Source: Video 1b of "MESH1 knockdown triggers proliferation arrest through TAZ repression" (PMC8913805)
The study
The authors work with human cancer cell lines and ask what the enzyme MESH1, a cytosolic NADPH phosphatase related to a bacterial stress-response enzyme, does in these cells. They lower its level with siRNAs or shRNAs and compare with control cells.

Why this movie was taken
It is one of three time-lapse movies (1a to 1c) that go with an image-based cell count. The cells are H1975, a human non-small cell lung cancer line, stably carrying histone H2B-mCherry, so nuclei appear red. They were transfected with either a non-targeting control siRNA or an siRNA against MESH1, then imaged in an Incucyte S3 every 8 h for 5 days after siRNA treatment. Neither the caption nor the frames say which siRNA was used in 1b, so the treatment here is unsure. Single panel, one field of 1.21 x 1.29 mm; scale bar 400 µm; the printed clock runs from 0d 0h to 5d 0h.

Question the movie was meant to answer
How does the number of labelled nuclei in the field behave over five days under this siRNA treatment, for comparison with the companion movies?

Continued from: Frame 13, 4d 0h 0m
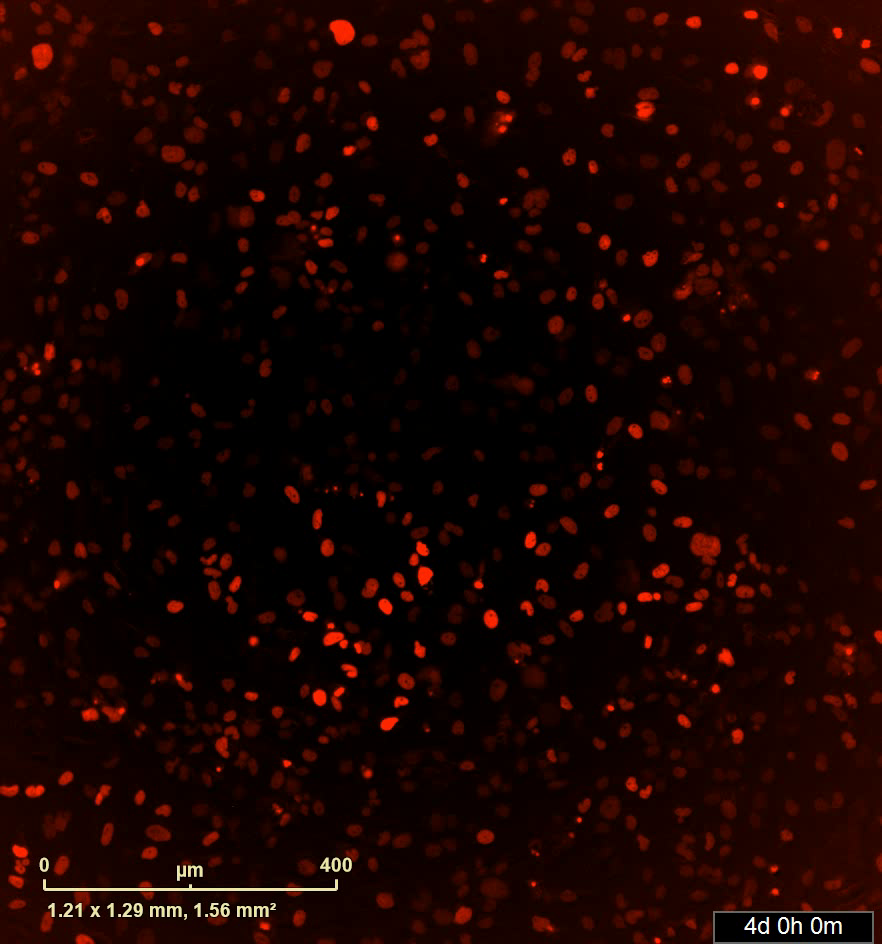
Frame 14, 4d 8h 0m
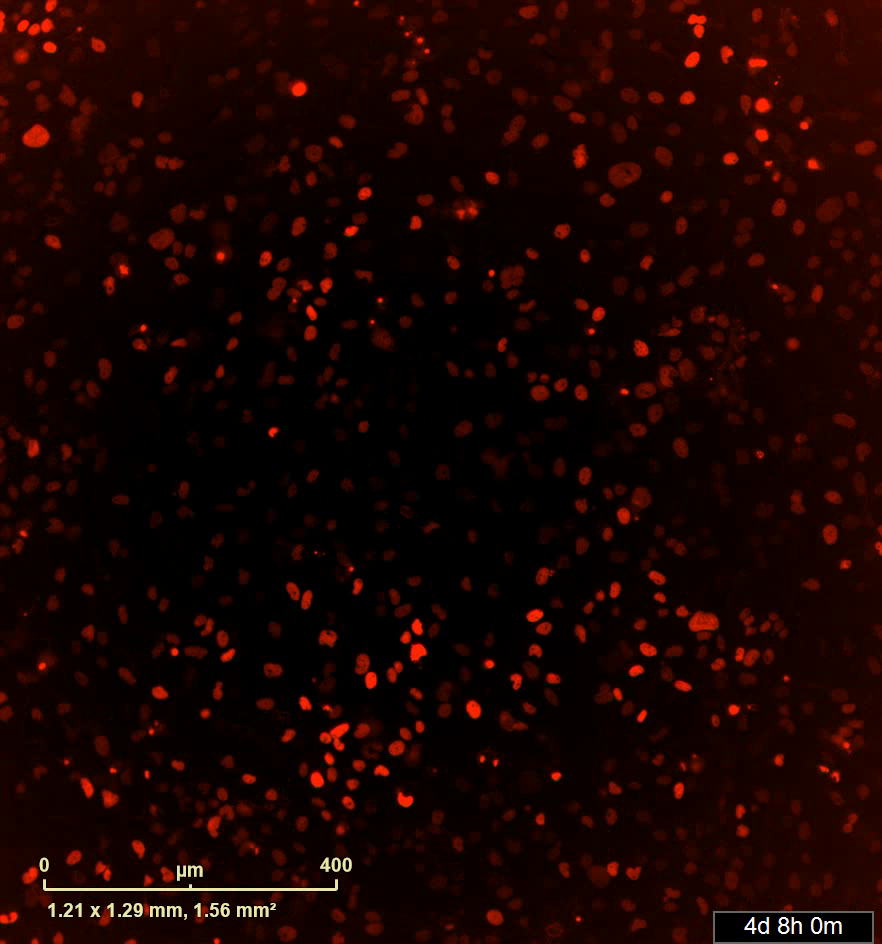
One large cell has left its condensed state without dividing, and another is dying. Where the banded mass lay, a single pale oval of about 1,200 µm² has re-formed with about the same total H2B-mCherry signal and no daughter beside it. That is what mitotic slippage would produce: chromosomes condense, segregation fails, and one nucleus with all the DNA returns to interphase. The other condensed large nucleus, beyond the brighter colony, has instead shrunk to under 200 µm² as a compact body with a small fragment nearby, which favours death.

The population otherwise shows no clear net gain over these 8 h. A field shift of about 110 µm brought bright clusters and a string of fragments into view along one margin, so those are neither growth nor new deaths. Most bright nuclei match one-to-one, but one irregular, condensed nucleus between the colony and the giants has apparently given way to two dimmer ovals about 20 µm apart, probably sisters. The lobed nucleus remains undivided.

Below the colony, two small compact bodies appear about 20 µm apart near a clumped nucleus, which fits apoptotic fragmentation better than healthy daughters. The corpse cluster persists, while another trio of compact bodies has gone, consistent with detachment or engulfment. Low net growth has no established cause.

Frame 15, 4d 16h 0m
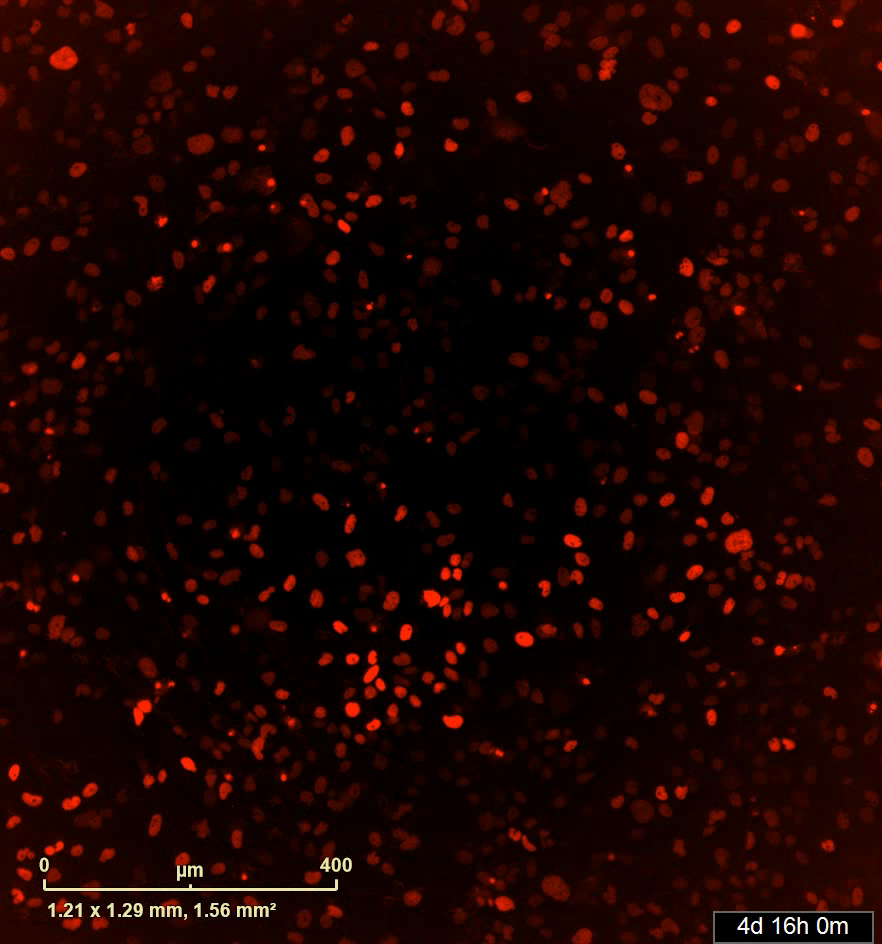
The bright cells around the giants are multiplying while death and clearance go on elsewhere. Bright nuclei in and around that group rise from about 38 to 46 in 8 h, and many are small, evenly labelled ovals, as expected of recent daughters. The group lies well inside the field, so cells entering at an edge cannot explain the gain, though crawling from the adjoining colony may contribute. Two small, equally bright nuclei also lie where one member of a bright trio is expected, most simply sisters. The large, ragged, intensely bright nucleus beside them has looked this way since about 3d 8h, far longer than a mitosis, so overlap or abnormal DNA content is likelier. The lobed nucleus remains undivided.

The long-lived corpse cluster is now only a faint smear, as expected if its chromatin has degraded or detached, and the two compact bodies below the colony have gone, which supports my fragmentation reading. A condensed body near them persists. New losses are probable: bright specks flank a formerly intact group on the colony's far side. The field shifted about 120 µm, so clusters entering or leaving are not growth or loss. The population as a whole gains only slightly, without identifying the siRNA.

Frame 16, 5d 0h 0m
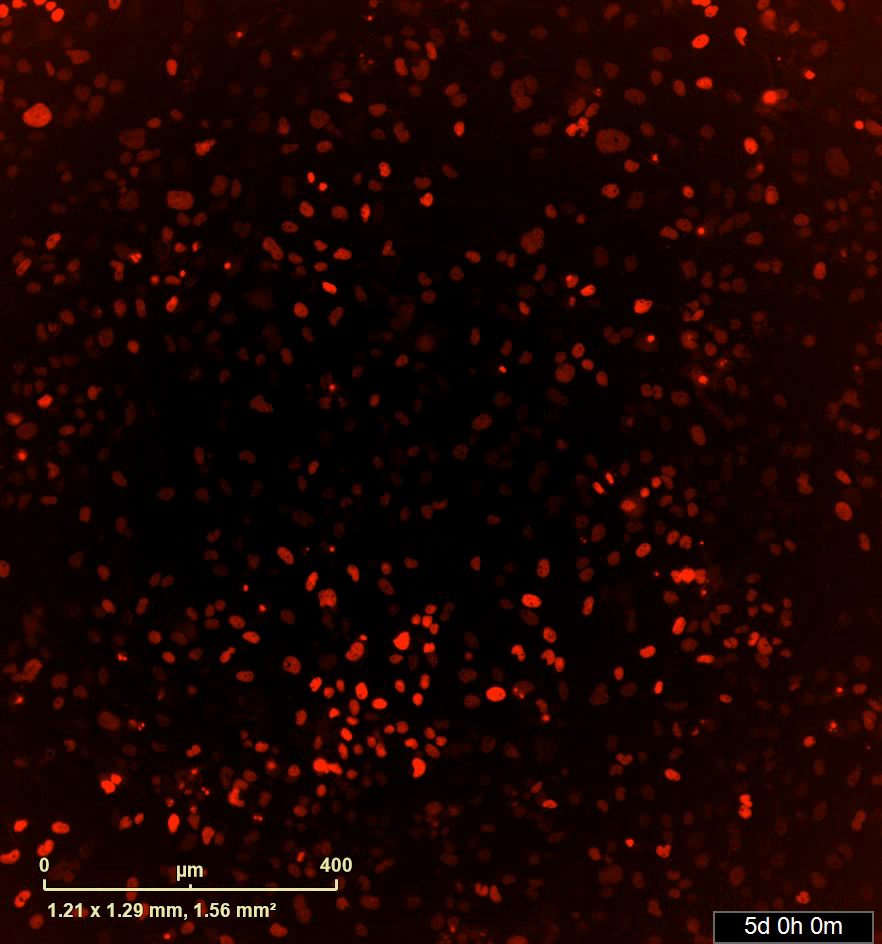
The bright group around the giants is still multiplying, while the lobed nucleus finally condenses. Bright nuclei in and around that group rise from about 46 to 57 in 8 h and are mostly small, smooth ovals, so division there outpaces loss, with local crawling a possible contributor.

The lobed nucleus is gone from its place beyond the colony, and an intensely bright, irregular bar with small specks lies about 45 µm away, smaller but with a total H2B-mCherry signal in the same range. The same chromatin has probably compacted, so an oversized, polyploid cell is attempting an abnormal mitosis or dying; one frame cannot separate these. Not far off, two narrow, parallel bright bodies about 20 µm apart look like separating sister chromatids in late mitosis, though no parent can be traced.

The colony's ragged bright nucleus stays bright and single. The trio beside it is now four, through a division or a neighbour crawling in. Below the colony, new scattered fragments fit further apoptosis.

After allowing for a shift of about 85 µm, the population ends at nearly three times its starting number, but most of that gain came in the first two days. Slow late growth is therefore plausible, although this movie alone cannot tie it to MESH1.

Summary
H1975 cells divide, crawl and die, and H2B-mCherry in their chromatin lets nuclei stand in for cells. The count is divisions minus death, detachment and edge crossing. The population started sparse, at roughly 245 nuclei (0d), reached about 550 by 1d 16h, and then rose only to about 720 by 5d. Within the area present in every frame, numbers doubled in the first 40 h (about 200 to 410) and gained only about 1.4-fold over the next 80 h (to about 580). A brighter colony, probably clonal, produced a burst of divisions by 1d 8h to about twenty nuclei; its cells then mostly enlarged and spread. Small compact chromatin bodies, many of them probably apoptotic, became several times more numerous by 2d and then stayed roughly level.

Growth did not stop everywhere. The bright group around the giants, well inside the field, held about 30 bright nuclei at 3d 0h and 57 at 5d 0h, most of the gain coming after 4d 8h. The cells therefore cycle unevenly, without a general arrest.

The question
The movie answers the question for its own field: nuclei increase about threefold over five days, fast until about 1d 16h and slowly afterwards. The counts are approximate, because faint nuclei are missed, some debris is counted and the field shifts by up to about 135 µm, but the slowdown also appears in the shared area. The same count on the companion movies places 1b between them. In 1a nuclei go from about 250 to 1,680, matching 1b until 1d 16h and then pulling away. In 1c they go from about 210 to a peak near 400 around 2d 8h and then fall to about 330. The captions available do not say which siRNA was used, but 1a behaves like a control and 1b like a partial block, so 1b is probably a MESH1 siRNA whose effect appears after a lag of nearly two days. MESH1 knockdown is known to repress proliferation and cell-cycle genes in human cancer cells (PMC8298397). One field per condition cannot establish the effect, and neither the siRNA's identity nor MESH1 level is visible here.

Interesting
1. Oversized nuclei grow without dividing. The lobed nucleus roughly doubled in area, from about 480 to 1,000 µm², by 3d, its total H2B-mCherry signal more than doubled, and by 5d it had apparently condensed into a bright bar. Another large nucleus condensed at 4d 0h and re-formed as a single nucleus at 4d 8h, probably by mitotic slippage. Endoreplication and failed mitosis have been described in polyploid giant cancer cells (PMC9957731). Confidence is moderate, because each rests on one cell followed every 8 h. DNA-content staining and imaging every 5 to 10 minutes would test it, and comparison across the three treatments would show whether MESH1 matters.

2. Division is uneven in time and place: a burst in the brighter colony by 1d 8h followed by a long pause, and a later rise around the giants. Shared ancestry, crowding or cells that escaped or recovered from the siRNA could explain this. Confidence is moderate for the pattern and low for the cause. Lineage tracking with a FUCCI cell-cycle reporter and a single-cell readout of MESH1 would separate these.

3. Chromatin debris lasts for different times: some fragments disappear within 8 h, while one corpse cluster persisted for about 40 h, from 2d 16h to 4d 8h. Neighbours may engulf some corpses while others simply detach or decay. Confidence is moderate for the timing and low for the mechanism. A caspase-3/7 reporter, a membrane label and an engulfment inhibitor would test it.

